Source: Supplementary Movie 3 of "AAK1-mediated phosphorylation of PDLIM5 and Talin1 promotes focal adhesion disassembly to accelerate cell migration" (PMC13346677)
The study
The authors study two related kinases, AAK1 and BMP2K, in cultured human retinal pigment epithelial (RPE) cells, asking which proteins they phosphorylate and what they do in endocytosis, cell adhesion and migration. PDLIM5 is a PDZ-LIM protein found at focal adhesions and on actin stress fibres.

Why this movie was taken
It is a magnified view from the preceding movie, in which RPE cells were seeded on collagen I and imaged immediately while attaching and spreading. No drug treatment is mentioned. Live TIRF microscopy shows only fluorescence close to the coverslip. Three side-by-side panels show one region: left, mNeonGreen-paxillin (green), the focal adhesion marker; middle, mScarlet-AAK1; right, PDLIM5-HaloTag (far-red dye). The middle and right panels use false-colour intensity scales, apparently dark/blue-purple for low to yellow-white for high. One image every 3 min; the full recording lasted 5 h, but the time span of this excerpt is not printed. No clock or scale bar is visible. Many file frames are repeats.

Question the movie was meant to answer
How do AAK1 and PDLIM5 signals at focal adhesions change over time, relative to paxillin?

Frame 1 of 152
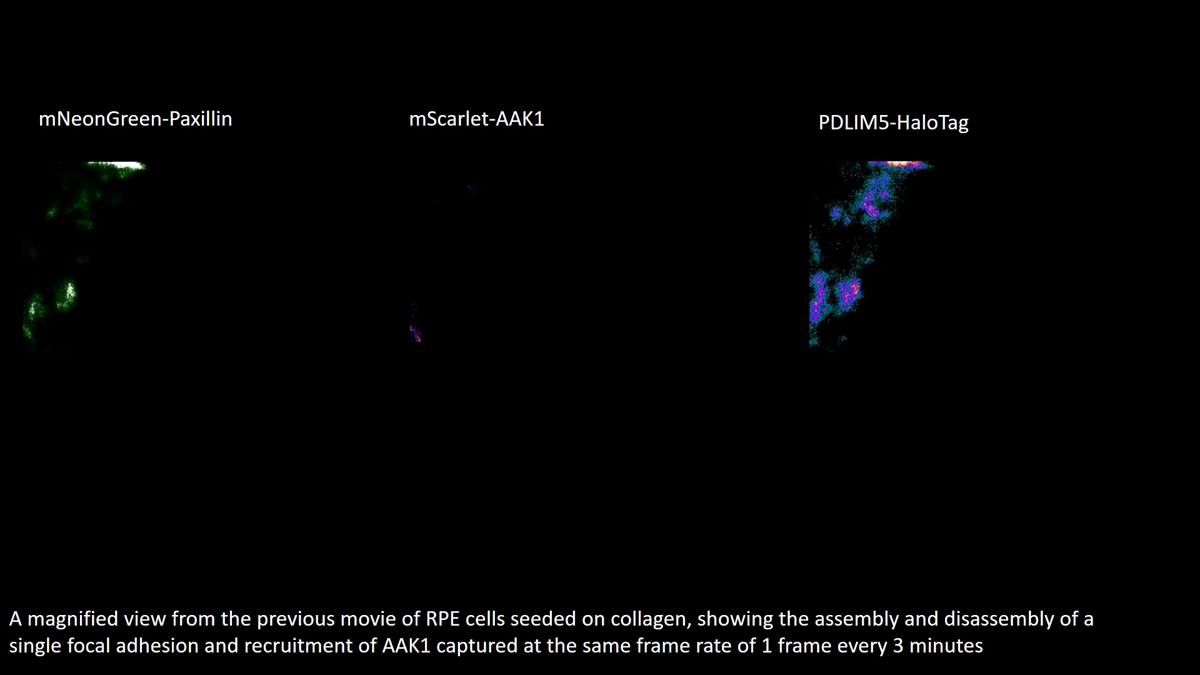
An RPE cell is settling onto collagen I, gripping it through focal adhesions. There, integrins bind collagen outside the cell and a layer of adaptors, including paxillin, couples them to actin. In spreading cells generally, small adhesions form under the advancing edge, and those that come under actomyosin tension enlarge while others are taken apart. PDLIM5 sits on the actin-linked side, on adhesions and stress fibres. AAK1 is best known for phosphorylating the clathrin adaptor AP2 during endocytosis (PMC6706699), and since integrins can be internalised by that route (PMC4846324), a kinase arriving at adhesions might help dismantle them. The movie tests when AAK1 and PDLIM5 come and go relative to paxillin.

At this moment the cell's margin covers only one corner of the shallow strip being imaged; the empty part of that strip ahead of the margin is probably collagen the cell has not yet reached. Paxillin already marks a few compact adhesions near that margin and a strong one cut off by the crop. PDLIM5 is concentrated at the same sites and extends more diffusely around them, so both proteins are present in these adhesions. AAK1 is nearly undetectable apart from a small patch near the lowest paxillin-marked adhesion, so most paxillin- and PDLIM5-containing adhesions here lack detectable AAK1 enrichment. Display scaling could hide low levels: in the wider recording, AAK1 is visible beneath rounded cells from its first image.

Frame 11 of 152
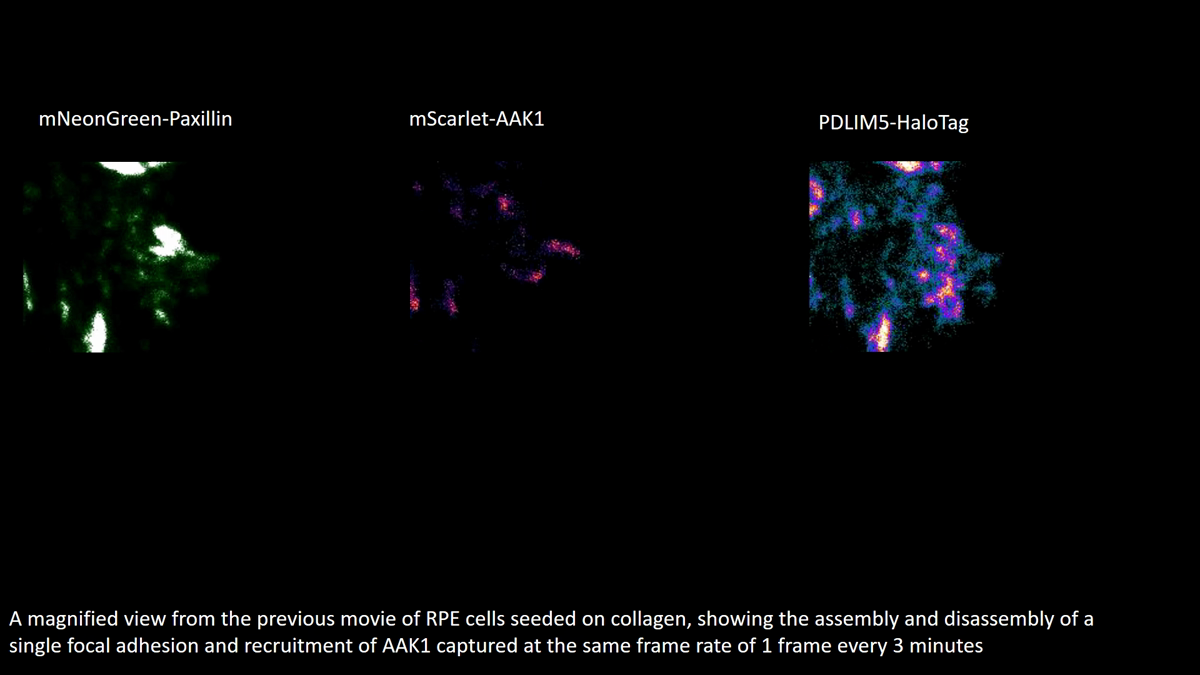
The cell is spreading quickly and building new adhesions as its margin advances, and AAK1 is now appearing at some of them. Paxillin-marked contacts have become elongated streaks, the shape expected when actomyosin pulls on them, and two have become very strong: one behind a pointed protrusion (the main adhesion), another cut off by the lower edge of the crop (the lower adhesion).

The three proteins do not rise together. The large lower adhesion is rich in paxillin and PDLIM5 but has almost no detectable AAK1. AAK1 instead overlaps narrower paxillin streaks farther back, where PDLIM5 is now modest, and a small patch of it overlaps the outer edge of the strong adhesion at the protrusion. PDLIM5 also forms a band behind the leading edge, perhaps on actin bundles. AAK1 may therefore join only some adhesions, or a particular stage, but these frames cannot show that it triggers disassembly.

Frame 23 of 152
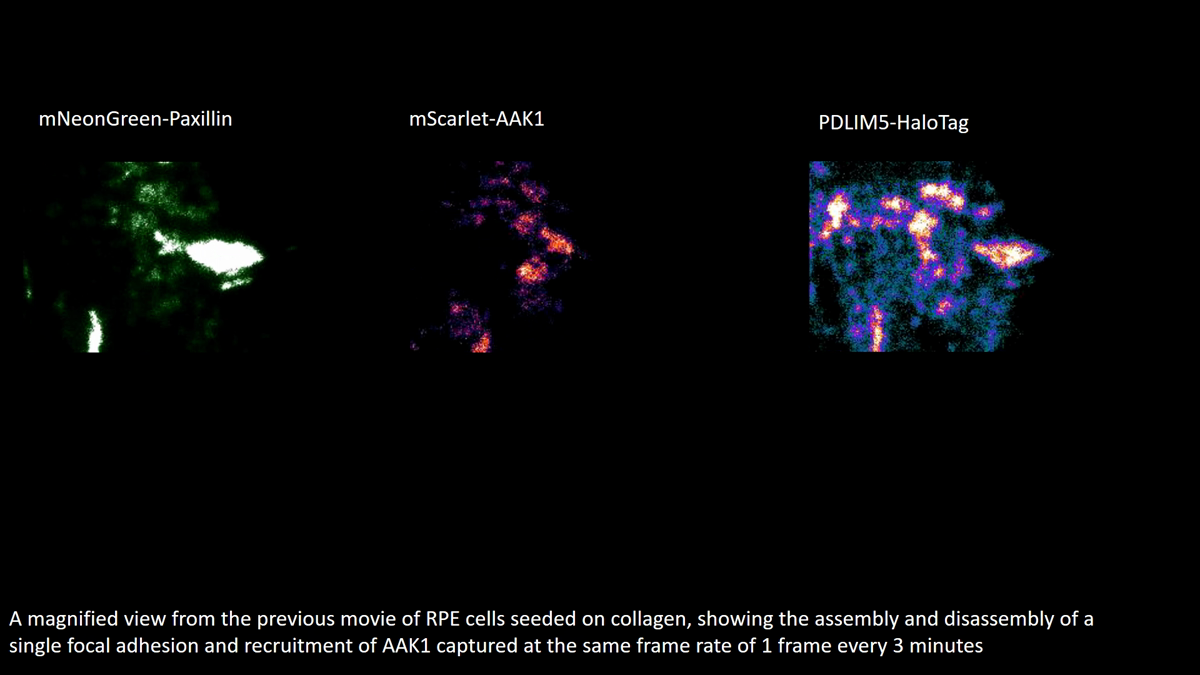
The cell is extending its protrusion by building the main adhesion outward while its older, cell-facing part loses paxillin. Growth at the front and loss at the back shift the contact forward, although individual molecules need not slide. Paxillin first spread from the original compact site into a long streak; that site is now only a thin tail behind a broad wedge at the tip. PDLIM5 fills this wedge, consistent with a growing adhesion under actomyosin tension.

AAK1 instead gathers at the thinning rear and beside it, leaving the wedge nearly empty. The lower adhesion, earlier almost without AAK1, gained signal as it narrowed and lost paxillin, though some PDLIM5 persists. Association with declining regions now looks more likely than random overlap, but AAK1 could follow disassembly rather than drive it. PDLIM5 also forms changing patches behind the edge with little paxillin, perhaps on remodelling actin, so its signal alone does not identify adhesions.

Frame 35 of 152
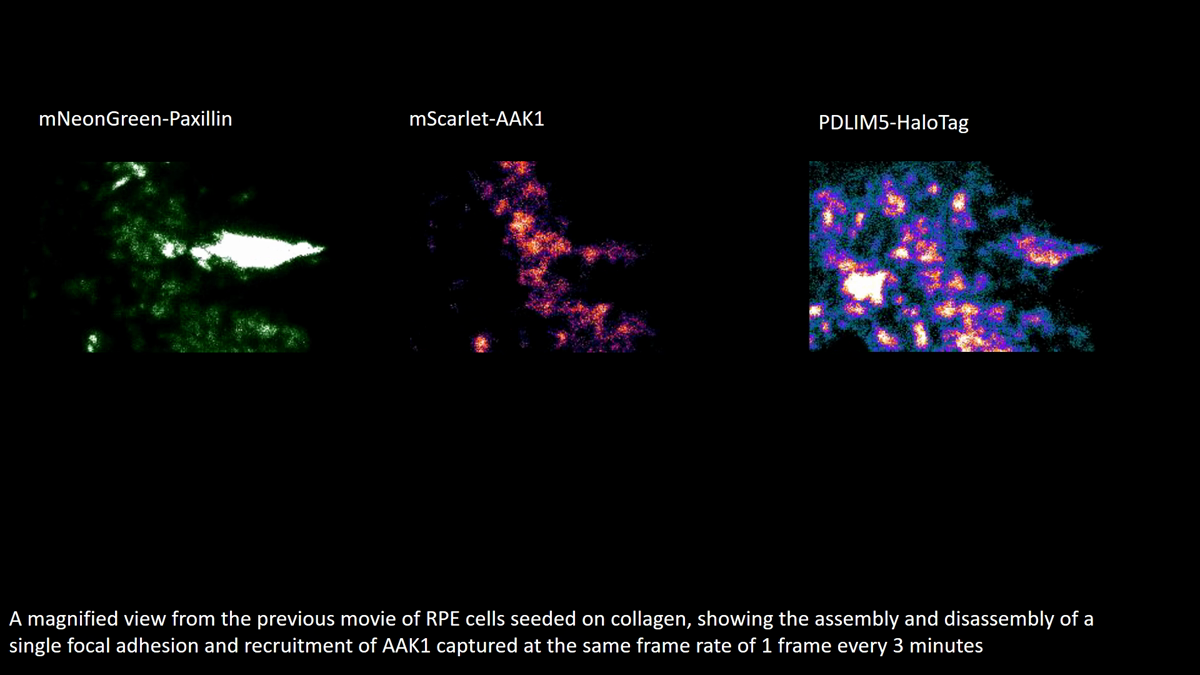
The cell is dismantling one adhesion while extending another. At the lower contact, AAK1 overlaps the paxillin streak and peaks midway through the interval as the streak shrinks, then contracts to a spot once little paxillin remains. AAK1 is thus present during disassembly rather than only afterwards. PDLIM5 there had made its largest drop while AAK1 was first appearing, and it changes only modestly within what is left of the streak, so this contact gives no clear order between the two.

The main adhesion still grows outward in steps, pushing out a thin paxillin spike that then thickens into a longer wedge. Its rear gives a clearer order: PDLIM5 falls sharply there first, then AAK1 enters as a weak streak while that end begins to narrow. Farther out, where paxillin still fills the wedge, PDLIM5 rises and AAK1 is nearly absent. Loss of PDLIM5 could reflect weakening attachment to actin. For integrin beta3 clusters elsewhere, loss of traction brings in clathrin adaptors such as Dab2 (PMC4846324), so AAK1 might follow a fall in tension, though tension is not measured here.

Below the main adhesion, diffuse paxillin, AAK1 and PDLIM5 appear together, probably as the spreading cell brings more membrane against the collagen, so AAK1 there need not mean adhesion recruitment.

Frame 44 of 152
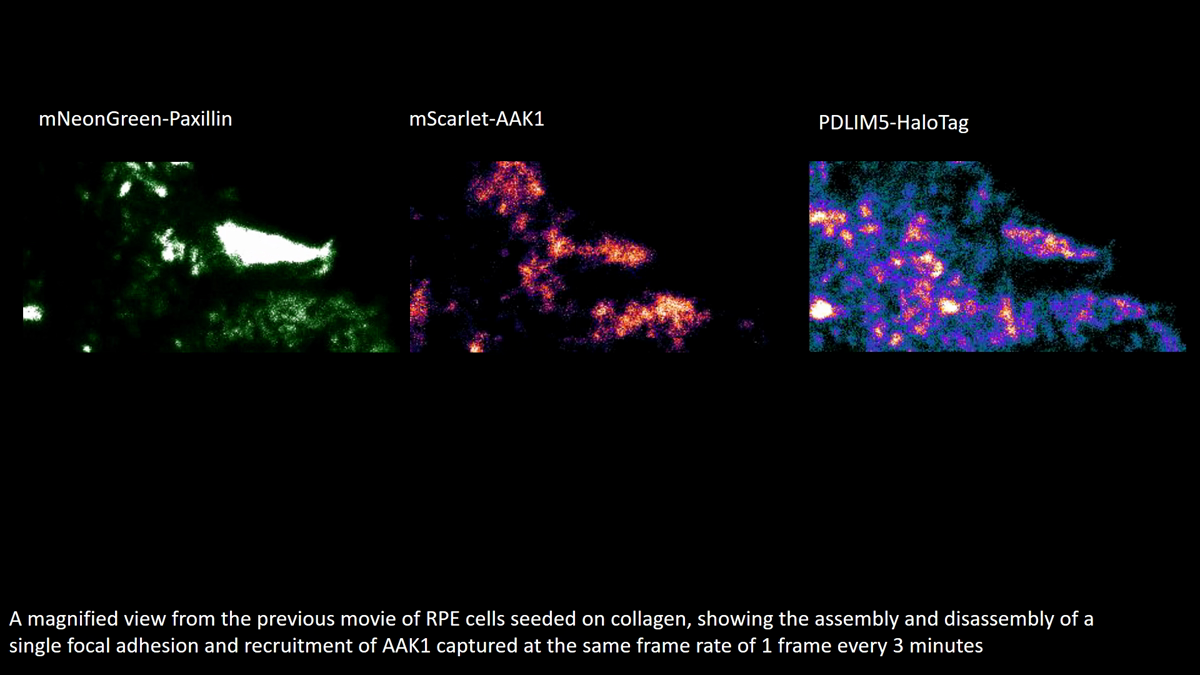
The main adhesion is now losing its cell-facing end as AAK1 builds up inside it. AAK1 has gone from a weak streak to a solid band over the rear and middle of the wedge. The wedge now ends bluntly, separated from residual paxillin patches behind it that still overlap AAK1. AAK1 remains largely absent from the outer part, where paxillin forms a small hooked tip, probably new contact at the margin.

The order differs along the wedge. At the rear, PDLIM5 had already fallen before AAK1 became strong. In the middle, AAK1 rises while paxillin still fills the wedge and PDLIM5 is at, or only just past, its peak, so AAK1 can enter without long prior PDLIM5 loss. PDLIM5 persists along most of the wedge, so the body of this adhesion probably stays linked to actin while its rear is trimmed, although paxillin saturation hides internal changes.

The part of the cell below the main adhesion advances too. AAK1 strengthens there over diffuse paxillin without mature streaks, while an early PDLIM5 surge disperses, so AAK1 may also serve endocytic sites on newly apposed membrane.

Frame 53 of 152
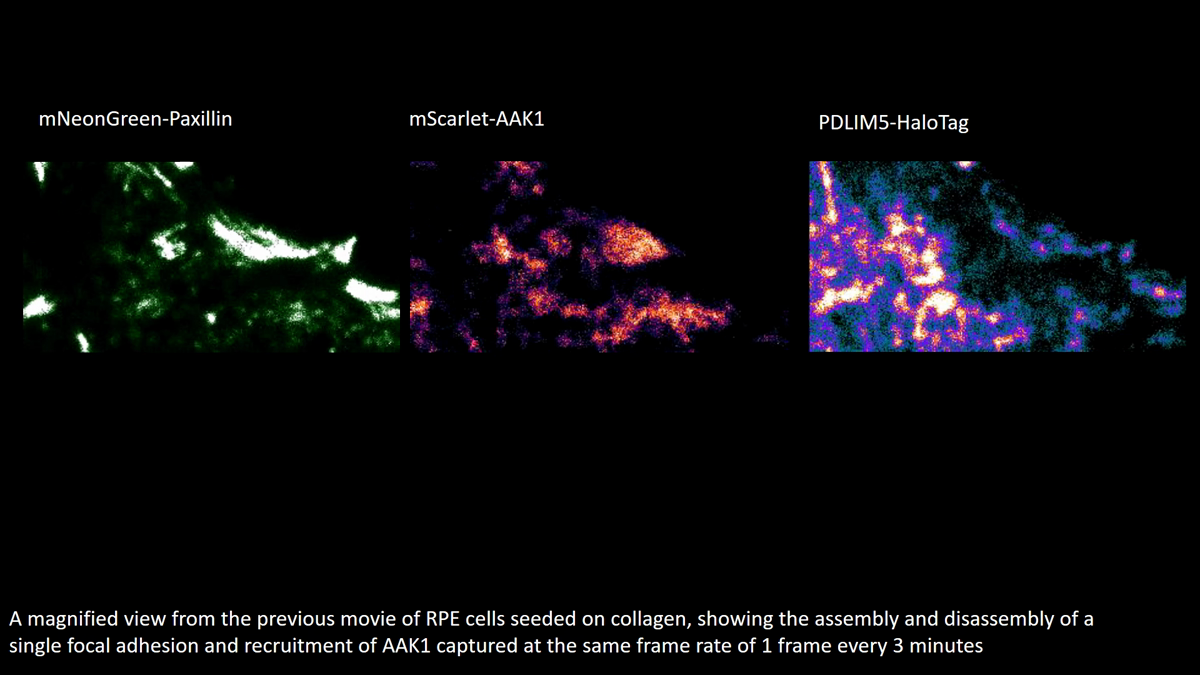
The cell has begun taking apart the body of the main adhesion while renewing its grip farther out. AAK1 grew from a band into a broad patch over the wedge's rear and middle, PDLIM5 fell from a strong streak to weak fragments, and paxillin thinned from a filled wedge to an uneven strand. In the middle, AAK1 was enriched before most of the PDLIM5 and visible paxillin was lost. The outer third behaves differently: its PDLIM5 drops by about half or more and its paxillin narrows while AAK1 is still absent or barely detectable. Disassembly can therefore begin without visible AAK1 enrichment, which favours AAK1 responding to weakened adhesion, or helping at some places only, over a single AAK1 trigger. Falling PDLIM5 probably reflects weaker coupling to actin.

The small hooked tip has thickened without detectable AAK1, supporting its reading as new contact. Nearby, a second adhesion grew rapidly from a speck of paxillin into a strong streak, with PDLIM5 but little AAK1.

Meanwhile PDLIM5 intensifies in patches and strands toward the cell interior, perhaps on reorganising actin. AAK1 persists below the main adhesion as diffuse paxillin fades, so some of its pool lies outside mature adhesions.

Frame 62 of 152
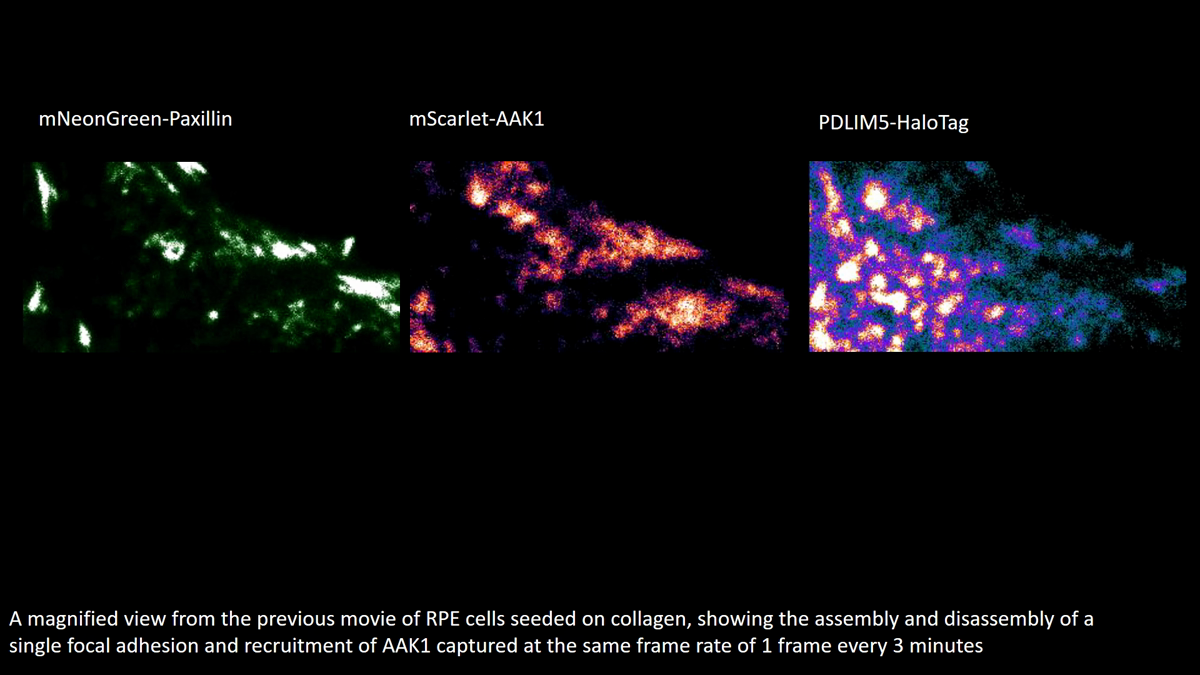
The cell is now dismantling the middle of the main adhesion quickly. AAK1 strengthened over the wedge first, while paxillin there was still a ragged streak, which then broke into fragments around one strong remnant. AAK1 also spread outward to the front of the remaining paxillin, but it reached that outer part after its paxillin and PDLIM5 had already declined. PDLIM5 has fallen almost to the surrounding level, so the remnant has probably lost most of its PDLIM5-linked actin coupling. Other paxillin contacts stay strong, arguing against general bleaching or loss of focus.

The second, recently grown adhesion is probably entering the same decline: PDLIM5 dropped first, and AAK1 now forms a streak along it while paxillin remains strong. The hooked tip is shrinking without detectable AAK1, another sign that paxillin loss need not involve visible AAK1 enrichment.

AAK1 also concentrates over faint paxillin below the main adhesion and coincides with PDLIM5 in interior patches lacking strong paxillin. Their overlap therefore is not confined to adhesions; close membrane apposition or remodelling actin could explain it.

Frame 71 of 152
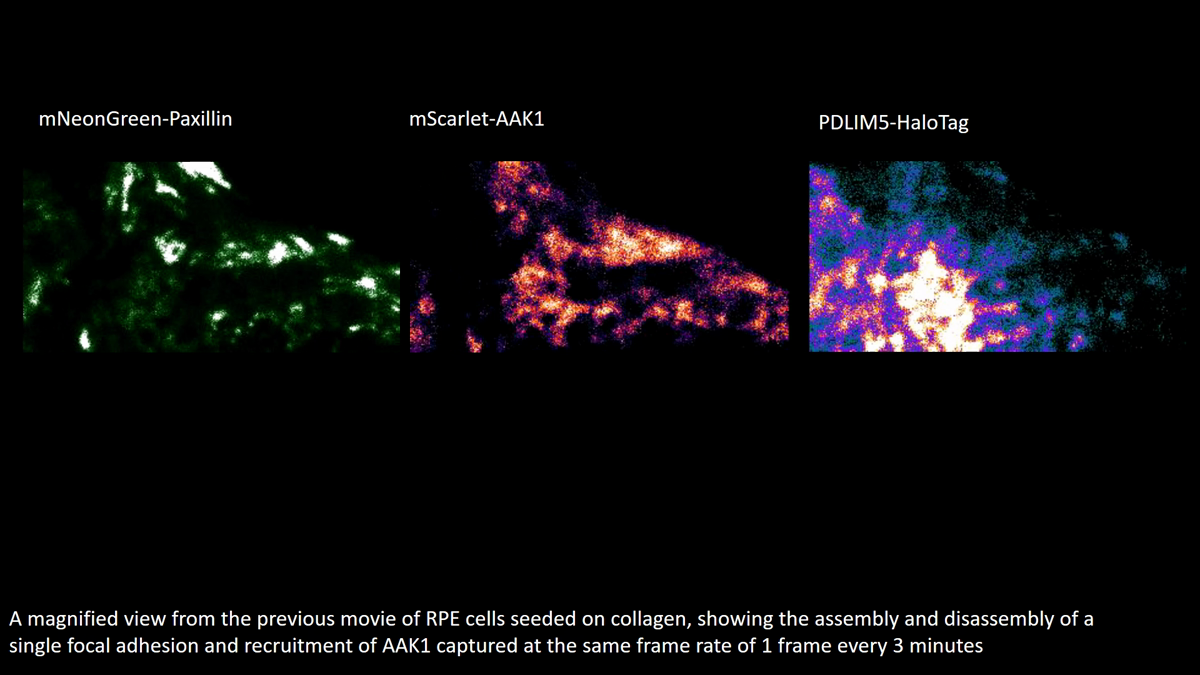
The cell has now dismantled much of the second adhesion. PDLIM5 fell first and AAK1 was already there while paxillin was strong; the paxillin streak then thinned and broke into small spots as AAK1 broadened around them. This strengthens the link between AAK1 and disassembly, though not causation. At the main adhesion, dismantling has slowed: AAK1 consolidated into a dense wedge, yet several paxillin fragments persist within it, and a small paxillin contact at the adhesion's original site has kept its signal alongside AAK1 throughout. AAK1 accumulation therefore does not clear paxillin at once. One possible reading is conversion rather than removal: in other cells, focal adhesions can lose paxillin and become clathrin plaques on the same integrins (PMC10920918).

A paxillin streak toward the cell interior also faded, with its PDLIM5, without obvious AAK1 enrichment, so AAK1 is probably not visibly required at every loss. The outer tip persists as a small, AAK1-poor contact. New paxillin streaks grow at the upper margin, some overlapping diffuse AAK1.

PDLIM5 patches merged into a large interior cluster with little paxillin, perhaps on reorganising actin. AAK1's lower patch dispersed into scattered spots.

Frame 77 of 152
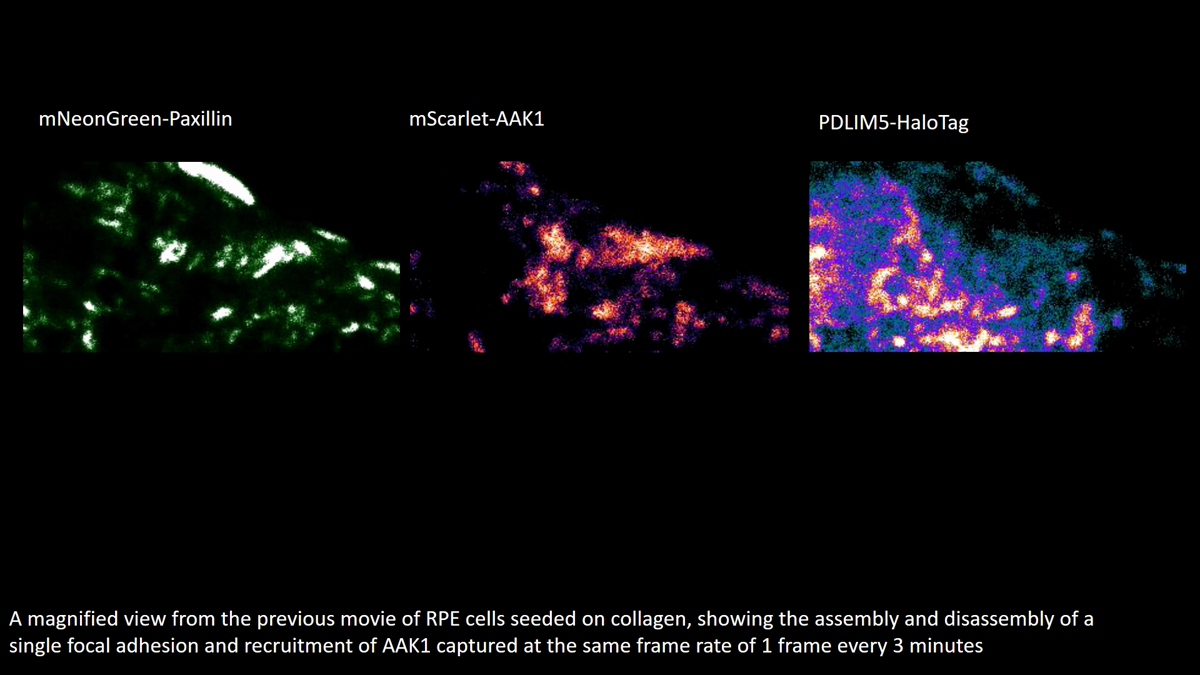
The cell is shifting its grip to the upper margin, where one paxillin contact has grown steadily into a large, thick streak. It has no obvious AAK1 and only faint PDLIM5, so an adhesion here can enlarge without strong enrichment of PDLIM5, and low PDLIM5 alone does not mark one for removal. Just inward, a narrower streak that overlapped AAK1 broke into weak spots after AAK1 there had begun to recede, again fitting AAK1 arriving before loss and leaving as it proceeds.

Dismantling of the main adhesion has stalled. AAK1 still fills the wedge, yet the outer paxillin fragments have thickened and joined into a short oblique streak. AAK1-rich sites can therefore retain or regain paxillin, which weakens any simple trigger role.

The dense interior PDLIM5 cluster first appeared lower down, partly cut off by the crop, and then thinned, leaving curved strands and a ring-like arc. It may therefore have shifted partly out of view rather than simply broken up. Rearranging actin bundles could carry PDLIM5 this way, but actin is not imaged. In the wider recording, neighbouring cells overlap with very unequal PDLIM5 levels, so a second cell could also contribute. AAK1 below the main adhesion remained in isolated clumps.

